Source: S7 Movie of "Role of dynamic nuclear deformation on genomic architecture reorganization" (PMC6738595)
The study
The authors ask how the arrangement of DNA inside the nucleus is reorganised during differentiation, as in rod photoreceptors of nocturnal mammals. They combine cultured mouse cells, mathematical modelling and live imaging of mouse retina. Chromocenters (CCs) are clusters of highly condensed, mainly centromeric heterochromatin.

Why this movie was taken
It is the live-tissue part of the work. Retina was excised from a 15-day-old (P15) C57BL/6J mouse, an age by which rods have lost the lamin B receptor, and the outer nuclear layer was imaged by two-photon microscopy. Grey is Hoechst 33342 (DNA). Single panel, projected fluorescence. Coloured balls mark the centres of mass of CC clusters in some cells only; ball colours seem to distinguish nuclei, but this is not stated. Lines are CC trajectories, coloured by time (bar: violet early, red late); they appear drawn ahead of time in the first frame. Z-series of 103 planes, 0.2 µm apart, every 10 min for 3 h; printed clock. Scale bar 5 µm.

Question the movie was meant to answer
In P15 rod nuclei, how do nuclear shape and CC positions behave over a few hours, and are the two related?

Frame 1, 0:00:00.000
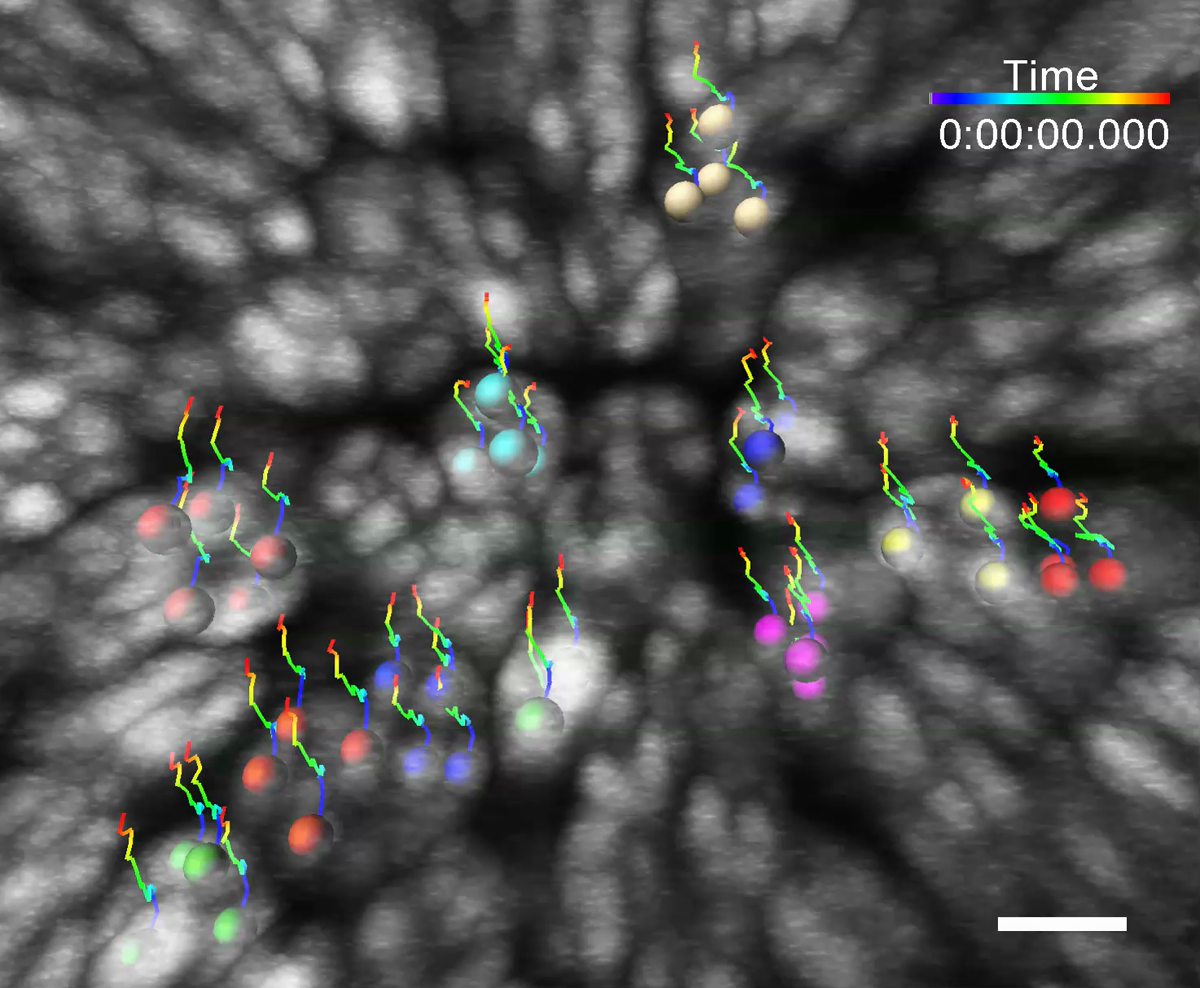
The tissue is the outer nuclear layer, where rod nuclei pack tightly in columns. Hoechst binds AT-rich DNA, so it brightens the satellite repeats of mouse chromocenters. In most cells, the lamin B receptor and lamin A/C tether heterochromatin to the nuclear envelope. Mouse rods normally make no lamin A/C and shut down the lamin B receptor as they differentiate (PMC10600220), and over 4–6 weeks after birth their chromocenters merge into a central mass surrounded by heterochromatin, with euchromatin outside (PMC6974353). This inversion reduces light scattering on the way to the outer segments. Without tethers, chromocenters must still meet to fuse, so the experiment asks whether nuclei change shape over hours and whether their chromocenters move with those changes.

At P15 the marked rods are still partway through inversion: most carry several separate chromocenter clusters, up to five in one nucleus, spaced a few micrometres apart rather than gathered in one core. That fits the roughly five chromocenters reported at P14 (PMC6974353). Some clusters lie behind others, so projection hides part of the arrangement. Nuclei range from rounded to elongated, probably squeezed by their neighbours, though projection and tilt also affect these outlines.

The pre-drawn tracks run nearly parallel across different cells for roughly 3–6 µm, which points to shared tissue or sample drift. Chromatin motion must therefore be read from changes in spacing between chromocenters of the same nucleus. No shape change can be judged yet.

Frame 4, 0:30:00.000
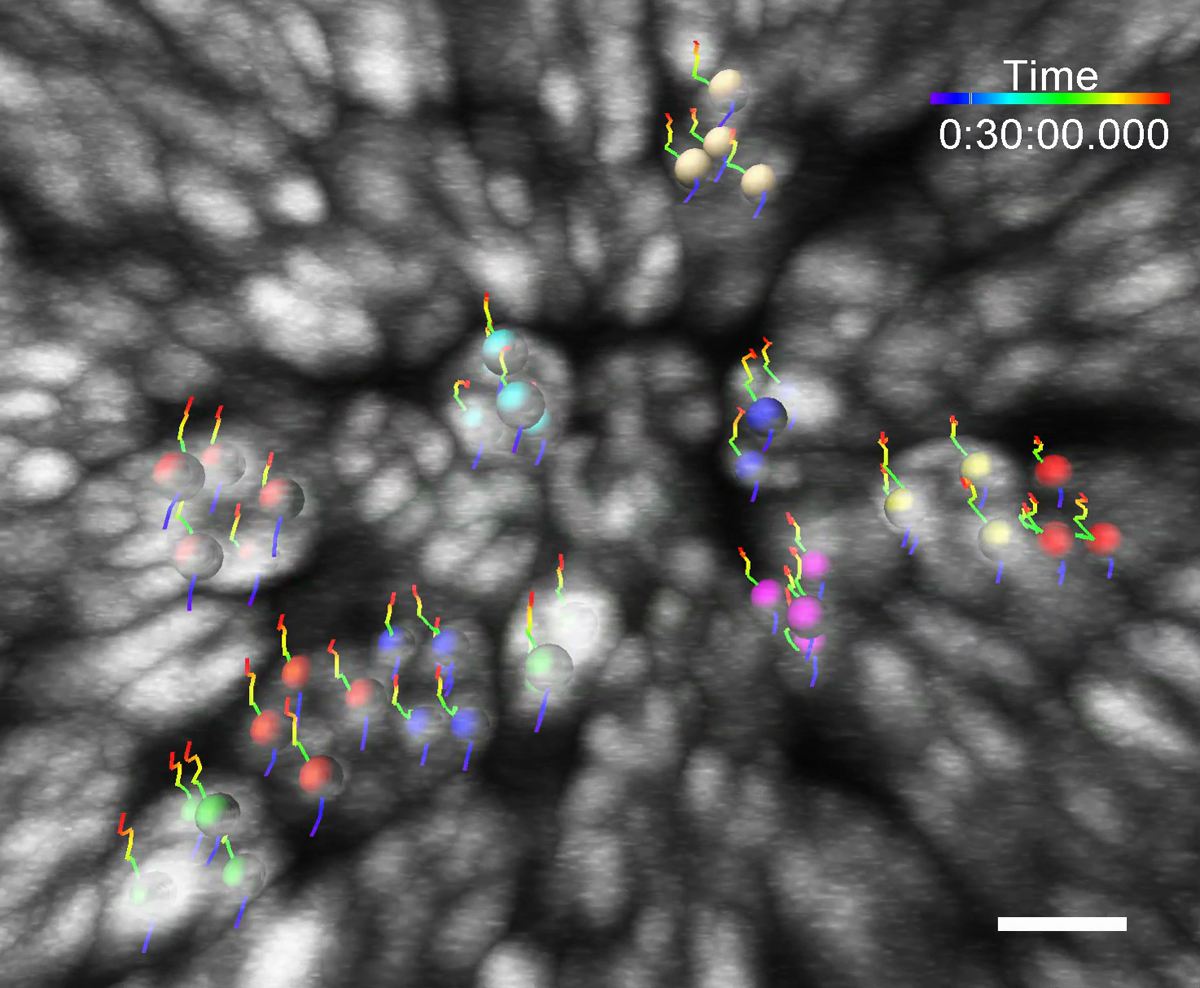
Over this half hour the rods keep their chromocenter clusters apart, and most of the motion is the tissue carrying whole nuclei along. Marked clusters shift together by about 1.3–2.4 µm, and unmarked neighbours and the dark gaps between nuclei shift the same way, supporting drift of the explant. The drift is not quite uniform, being larger in the lower-left marked nuclei than in the topmost and right-hand ones; the tissue may be deforming slightly or settling, or part of this may come from the projection.

Inside nuclei, the clusters largely hold their arrangement and none merge. In the four-cluster nucleus at lower left, the largest separations, which lie mostly along the drift, fall by roughly 0.3–0.4 µm, and in its lower-left neighbour by about 0.2 µm. The larger change exceeds the tracking error of about 0.1 µm, but the tissue around it also shortens slightly along the drift, so true approach cannot be told from compression or tilt. Nuclear outlines show no clear change beyond that drift. Losing the lamin tethers therefore does not bring clusters together within half an hour: the crowded chromatin between them probably keeps their movement slow and confined.

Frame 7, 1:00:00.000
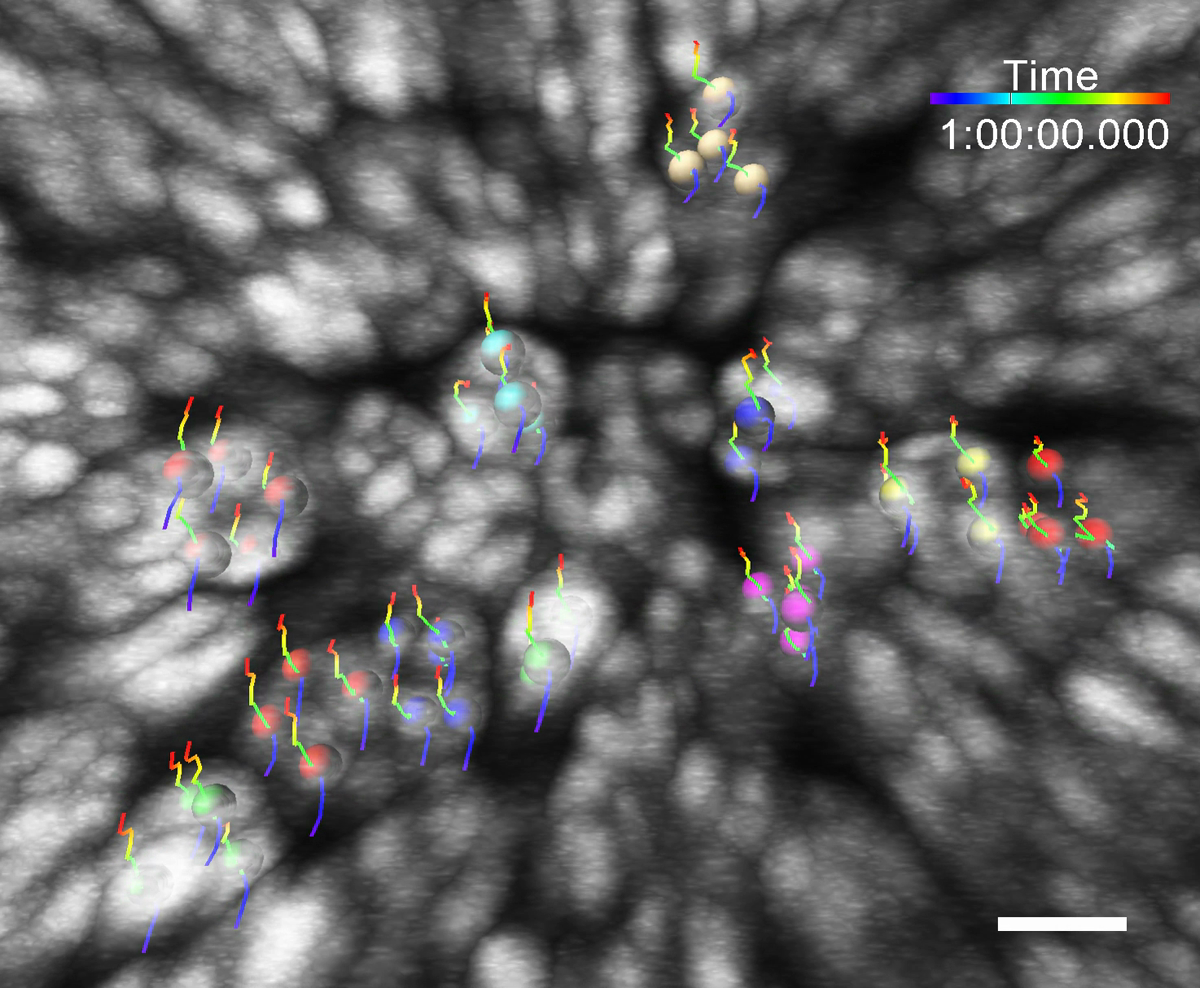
The rods still keep their chromocenter clusters separate after an hour, and the tissue is settling. Marked nuclei now move only about 0.1–0.7 µm, against 1.3–2.4 µm in the previous half hour, and many shift sideways as well as continuing along their earlier course. With slower drift, motion inside nuclei is easier to see, yet no clusters fuse and most keep their relative positions.

The four-cluster nucleus at lower left that had already narrowed goes on compacting, but mainly in one direction. Its separations along the drift shrink by another 0.2 µm or so, the longest from about 4.1 to 3.8 µm, while the widest one across the group stays near 3.9 µm. Shortening along one axis is what nuclear flattening would give, but tilt or local squeezing of the tissue would look the same. In the topmost marked nucleus, the outermost cluster comes only 0.1–0.3 µm nearer its partners, close to tracking error. The Hoechst outlines show no clear matching deformation, so shape and chromocenter position cannot yet be linked.

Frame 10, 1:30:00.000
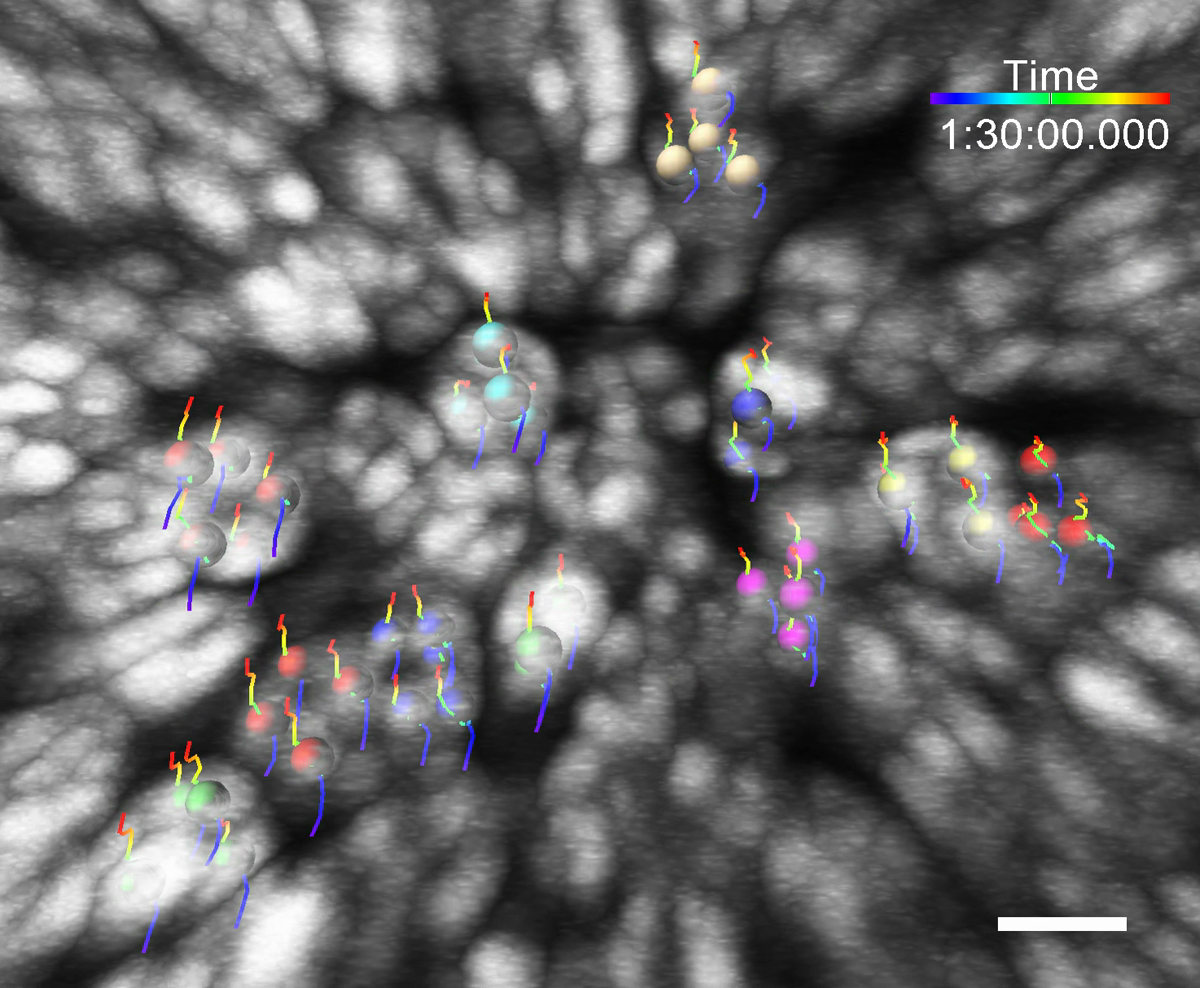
Halfway through, the rods still hold their chromocenter clusters apart, but in the four-cluster nucleus at lower left the clusters go on drawing together. Its longest separation falls from about 3.8 to 3.6 µm, and the one across the group now shortens by about 0.2 µm too. The tissue shifts briefly back along its course, then resumes it, leaving most clusters only about 0.2–0.7 µm displaced. This jitter is shared by neighbouring nuclei, so it says little about chromatin.

In the far-right nucleus, a fourth cluster shows beside the partner that had hidden it. In the last ten minutes the outer lower cluster jumps sideways, twice as far overall as its partners, so the group swings by some 6° and the lower pair closes by about 0.4 µm; with only one frame behind it, this could be tilt or tracking flicker. In the column-like group beside the central gap, one middle cluster moves about 0.4 µm from its lower neighbour, step by step, and slightly toward the upper one, a probable internal rearrangement.

The large left nucleus begins to turn, by about 5°, and its outline, some 6.2 µm across the drift at the start, is now nearer 5.6 µm. Its border with the left-hand neighbour is faint, so a link with shape is only suggested.

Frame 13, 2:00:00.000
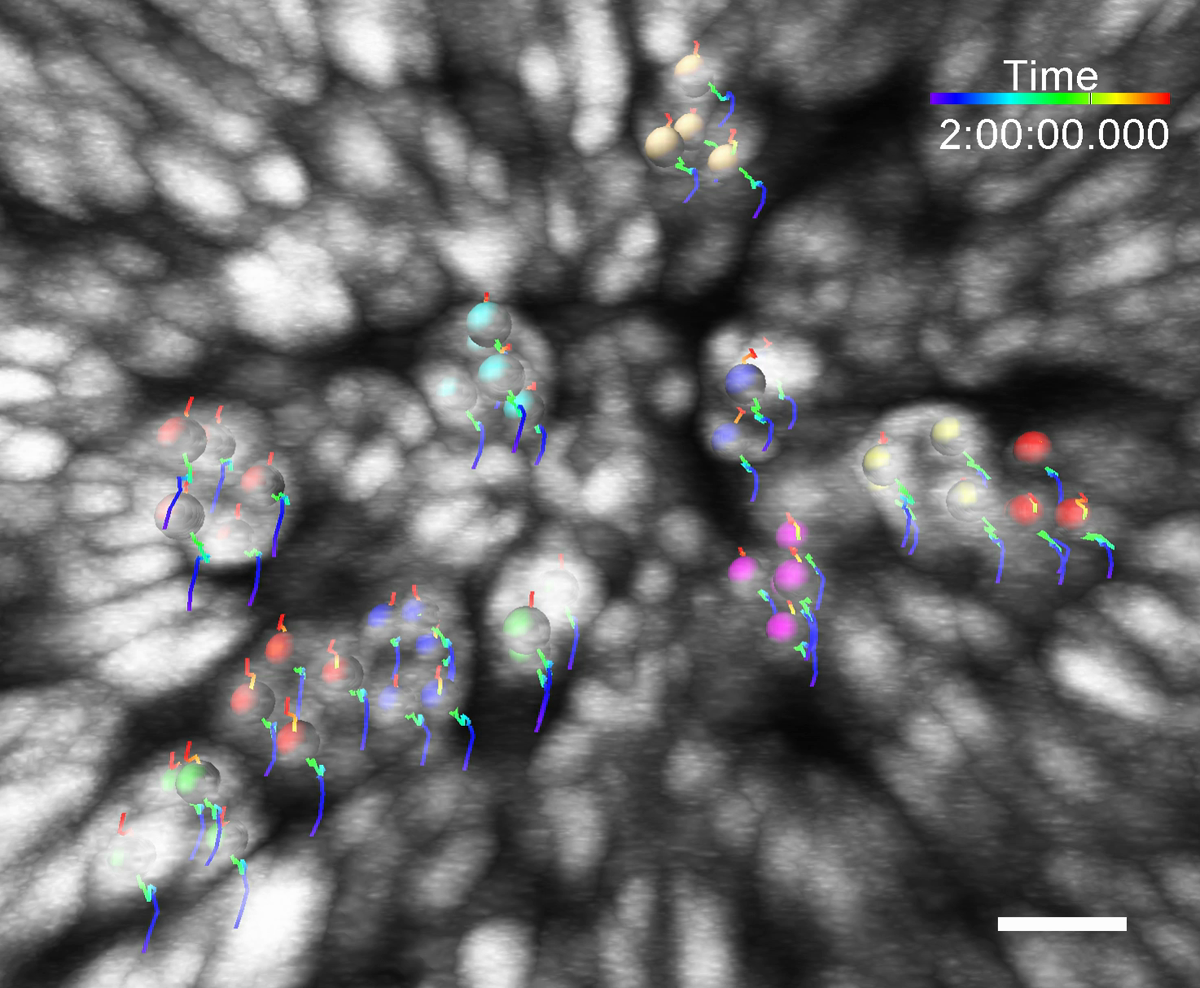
The rods hold their chromocenter clusters apart at two hours, but some nuclei now turn or rearrange internally as tissue drift resumes, carrying marked clusters about 0.5–1.5 µm, mostly after 1:40. The far-right nucleus moves only about half as far as its marked neighbour, so drift is uneven even between adjacent cells.

In the large five-cluster nucleus at the left, the lines joining its three clearest clusters swing progressively by about 10° in the same direction while their spacings change by roughly 0.2 µm or less, best explained by whole-nucleus turning. In the five-cluster nucleus beside the bright central one, the upper pair closes steadily by about 0.5 µm while the lower pair roughly keeps its spacing. In the column-like group, the lowest cluster separates by about 0.2–0.4 µm.

Such uneven changes suggest local chromatin rearrangement, although out-of-plane tilt could contribute. The outline of the nucleus with the closing pair can be followed roughly and shows no matching change, so its clusters probably move within a nucleus of nearly constant shape. No fusion is visible.

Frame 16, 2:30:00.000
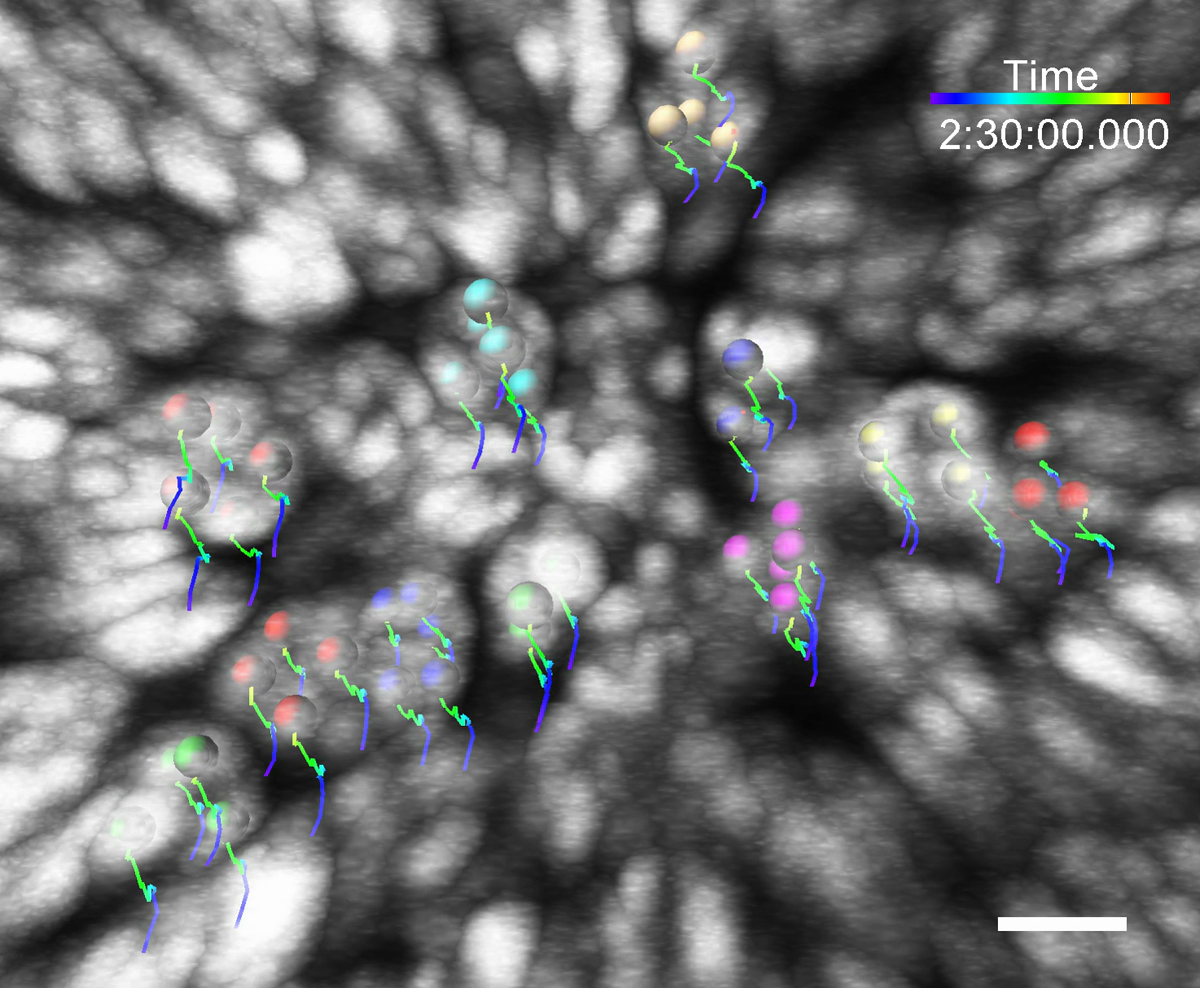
The rods still keep their chromocenter clusters separate at 2:30, but clusters within some nuclei shift unevenly. After a near pause until 2:10, the tissue drifts on and carries most marked clusters about 0.6–1.2 µm; the far-right nucleus again lags.

Several nuclei draw their clusters together. The four-cluster nucleus at lower left tightens again, its longest separation falling from about 3.6 to 3.3 µm. The upper pair in the five-cluster nucleus beside the bright central one closes from about 1.3 to 1.1 µm. In the column-like group, the upper pair closes by about 0.3 µm, mostly by 2:20, while the lower spacing barely changes. In the nucleus at the upper left of the central gap, the left-hand cluster instead falls slightly behind the others, and the two marked clusters right of that gap separate by about 0.3 µm. The large left nucleus largely stops turning.

Clusters that were hidden now show behind their partners, in the column-like group and in the nucleus beside the far-right one. The nearer clusters have been carried further along the drift than the deeper ones, so the tissue is probably shearing or nuclei are rolling in depth, and part of every projected spacing change may come from this. Nearing clusters do not fuse.

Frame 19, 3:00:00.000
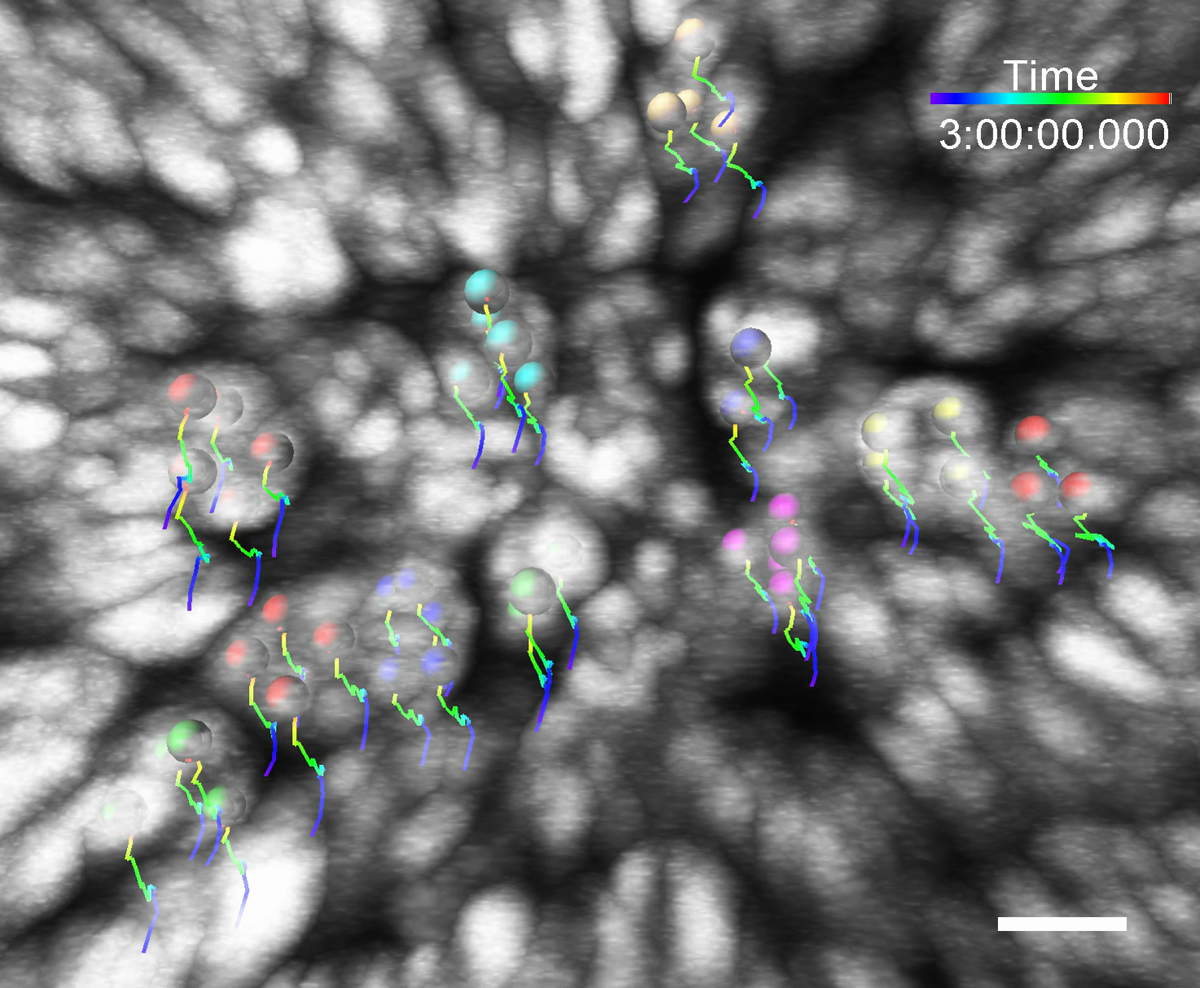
The rods finish three hours with their chromocenter clusters still separate, although spacing inside some nuclei keeps changing. Tissue drift resumes mainly in the last ten minutes, carrying the lower-left nuclei about 0.6–0.9 µm but those at the far right only 0.1–0.4 µm.

In the column-like group, the lowest cluster approaches its neighbours by about 0.2–0.5 µm after 2:40, undoing much of its earlier separation. The upper pair in the five-cluster nucleus beside the bright central one keeps closing, from about 1.1 to 0.9 µm, and does not reopen. In the nucleus at the upper left of the central gap, the top and middle clusters hold their spacing while the left-hand one draws away by about 0.1–0.2 µm more. The four-cluster nucleus at lower left stays compact. The large left nucleus appears to turn slightly again: its left-hand clusters advance about twice as far as its right-hand one, though this rests mostly on one step.

Some chromatin motion therefore reverses, as expected if it is confined, while other approaches persist, perhaps with small nuclear rotations or deformations. Fusion is probably rare on this timescale. Neighbouring borders now blur into the left nucleus, so whether shape drives these movements needs three-dimensional, drift-corrected measurements.

